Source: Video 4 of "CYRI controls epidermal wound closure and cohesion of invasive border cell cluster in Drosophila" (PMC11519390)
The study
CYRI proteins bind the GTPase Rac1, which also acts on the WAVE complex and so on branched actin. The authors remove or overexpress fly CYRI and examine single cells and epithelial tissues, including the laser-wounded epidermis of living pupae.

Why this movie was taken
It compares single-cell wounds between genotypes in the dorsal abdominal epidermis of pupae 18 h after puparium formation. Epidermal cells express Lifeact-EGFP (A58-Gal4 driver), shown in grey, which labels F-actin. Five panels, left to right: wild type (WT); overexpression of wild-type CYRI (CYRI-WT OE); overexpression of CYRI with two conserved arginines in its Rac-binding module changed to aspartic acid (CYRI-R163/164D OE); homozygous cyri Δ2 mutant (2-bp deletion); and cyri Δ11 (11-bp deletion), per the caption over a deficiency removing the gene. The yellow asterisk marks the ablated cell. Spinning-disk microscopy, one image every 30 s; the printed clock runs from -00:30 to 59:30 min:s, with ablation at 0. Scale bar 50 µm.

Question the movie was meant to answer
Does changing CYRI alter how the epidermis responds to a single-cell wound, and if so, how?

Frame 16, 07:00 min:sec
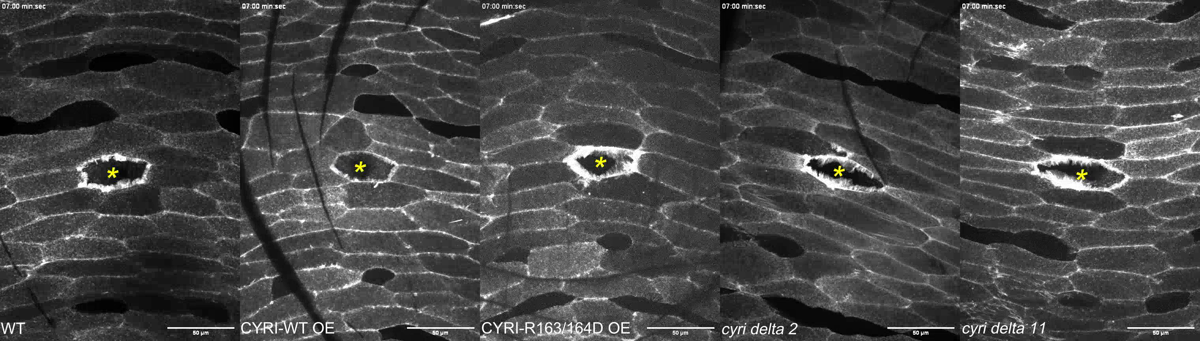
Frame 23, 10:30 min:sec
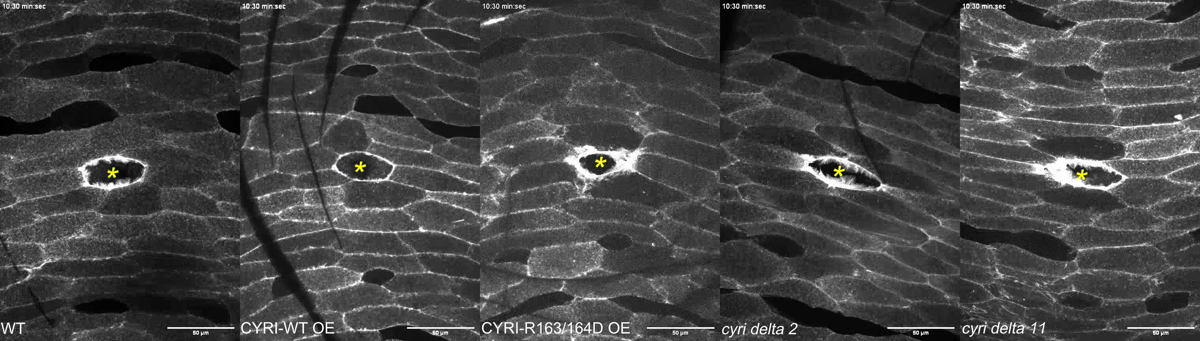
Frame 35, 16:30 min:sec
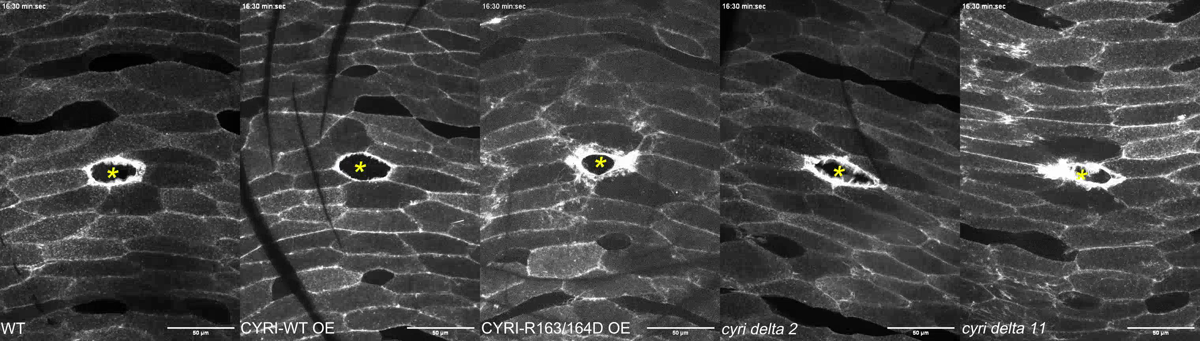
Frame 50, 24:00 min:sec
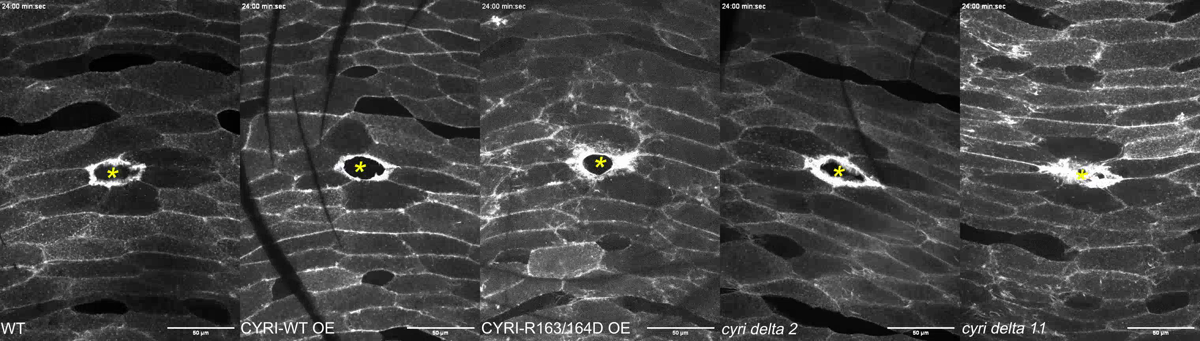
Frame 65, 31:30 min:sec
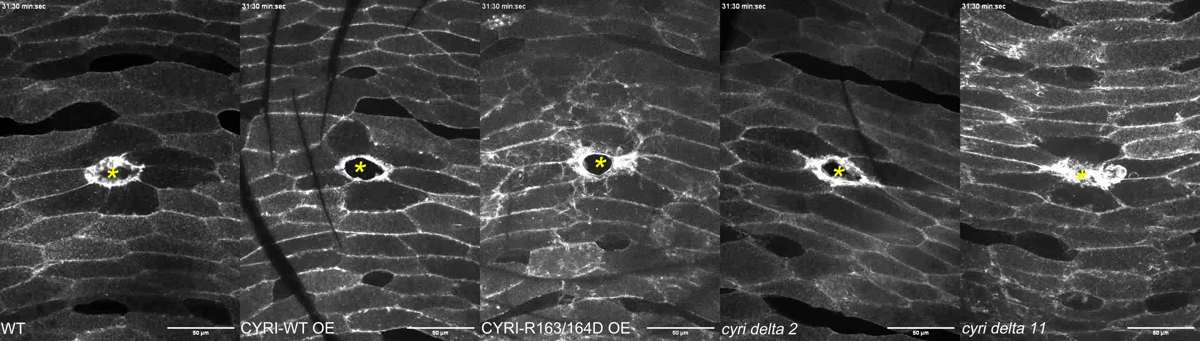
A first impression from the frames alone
Persistent actin tufts form far from the wound in R163/164D and outlast the early surface response. Borders were plain before ablation. Fine branched tufts, ruffle-like patches and puncta then appear around the wound from about 7:00-10:30, spread several cells away, and keep rearranging to 59:30 while the gap stalls. Wild type and CYRI-WT OE show far less. If the substitutions only abolish Rac binding, these cells should resemble wild type, so interference with endogenous CYRI or a new activity is a plausible inference. Spatially unconfined Rac activity would explain strong protrusion without completed closure.

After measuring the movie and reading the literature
Distant actin tufts after one skin wound
After one skin cell was killed in one fly pupa making an altered CYRI protein, cells several rows away grew flickering actin tufts for most of the hour; a delayed distant response is already known in normal pupae, and the available movies do not show that the altered protein causes the excess.

When one cell of the pupal abdominal epidermis is killed, its neighbours push lamellipodia into the gap. In the R163/164D panel something also happens far away. Before wounding, distant borders are plain. A cortical brightening fills the field by 3:30 and fades. A few tufts appear at cell corners, and from about 17-20 min branched tufts, loops and puncta spread over several rows and remodel until the movie ends. The first reader saw this correctly, though the sustained phase begins later than stated.

The excess is measurable but rests on one animal. Late new fine structure at 35-75 um averages 5.6% of pixels, the highest of 11 wounds; the next is 2.9%. The remodelling index is 14.5 against 3.7 in WT.

The decisive controls are missing: unwounded tissue, a second wound of this genotype, and a Rac reporter. What can be compared speaks against the simple mechanisms. If the altered protein blocked endogenous CYRI, cyri mutants should look alike; none of three does (1.2-2.4%). If it had a new activity, it should act in a cyri null; the one such wound is ordinary (2.4%). A joint effect with endogenous CYRI survives.

The better reading is one strong instance of a known response. The same laboratory reported in 2022 that in wild-type pupae of this stage cells several rows back extend lamellipodia late, after a calcium wave, and that Lifeact-EGFP shows it. In Video 6 a control with a Rac sensor gains patches on distant borders.

Several measurements weaken this reading. The early flash is largest here (0.95), but the second largest (0.58) was followed by no such tufts; across panels the link is not significant (p 0.066, or 0.21 without this panel), and within the panel it drops to 0.17 once distance is removed. The modest WT gain shows no distance trend and appears after wave and arp3 knockdown too, so it is not independent proof; only arp2 knockdown is flat. Tufts thin only mildly with distance, so a process unrelated to the wound remains possible.

The stalled gap stays near 120-147 um2, but across 18 wounds the paper's mean closure resembles wild type, so stalling is not a genotype trait. Fig. 5B shows this wound cropped, and I found no discussion of distant tufts.

To decide: score the 18 full-field R163/164D recordings blind against WT, with flash size as a covariate, and image unwounded pupae for an hour.

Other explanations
1. A process independent of the wound, or a focus change (about 20%). For: no unwounded control; new structure is still 5.0% at 110-150 um; larval epidermal cells become migratory by themselves later; overlying lines appear during the flash. Against: both indices fall with distance (rho -0.50; -0.27), tufts turn over in minutes, borders keep contrast.
2. An effect needing R163/164D together with endogenous CYRI, or R163/164D enlarging the early wound signal (about 10%). For: the two R163/164D wounds have the two largest flashes of 11 (0.95 and 0.58). Against: two wounds only; laser dose, contrast and expression uncontrolled.
3. R163/164D blocks endogenous CYRI (about 5%). Against: 3 of 3 cyri-mutant wounds (delta2, delta11, d11/Df) fall short, 1.2, 2.4 and 2.0% against 5.6%; many delta11 tufts were present before wounding.
4. A new activity of R163/164D alone (about 5%). Against: the R163/164D wound in a cyri null is ordinary, 2.4%; S2R+ cells expressing it look like controls. One wound, unknown expression.
Spatially unconfined Rac activity could sit under any of these; it is untested here.

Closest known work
PMC9076686 (Lehne 2022, opened) is nearest: same group, stage, tissue and single-cell wounds; in wild type, cells several rows back show a delayed response, extending lamellipodia along intact contacts, seen with Swip-1-EGFP and Lifeact-EGFP, after a calcium wave of 2.2 um/s. Differs: no CYRI transgene, and the passages read give no extent or persistence to 60 min. Left as new: only the strength and length of the response in one R163/164D OE pupa.
PMC10918254 (opened): Xenopus embryo wounds give a travelling apical F-actin rise with calcium, then a longer junctional rise; no late branched tufts in the passages read.
PMC3314956 (opened): larval abdominal cells spontaneously become migratory with lamellipodia later; unwounded.
PMC11519390 (source, opened). PMC7955166 and PMC6682259 (abstracts only): CYRI and Rac1 binding, no wounds.

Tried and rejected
Distant gain unique to R163/164D: not held; WT and most other panels gain some fine structure by 59 min.
WT gain as proof of a distant wound response: dropped; it does not fall with distance and wave and arp3 RNAi show it too.
Early flash as the cause: not established; partial rho 0.17 within the panel, and no significant link across panels.
Simple new activity or simple blocking of CYRI: disfavoured, each on 1 to 3 wounds.
Noise, saturation, bleaching, repeated frames: rejected.
Distant sensor patches as a CYRI effect: inconsistent; Video 6 control 1.85% against cyri RNAi 0.49%, Video 7 control 0.86% against RNAi 1.23%.
First ring-wise run was noisy within 28 um, with negative values before wounding; only outer rings are used.

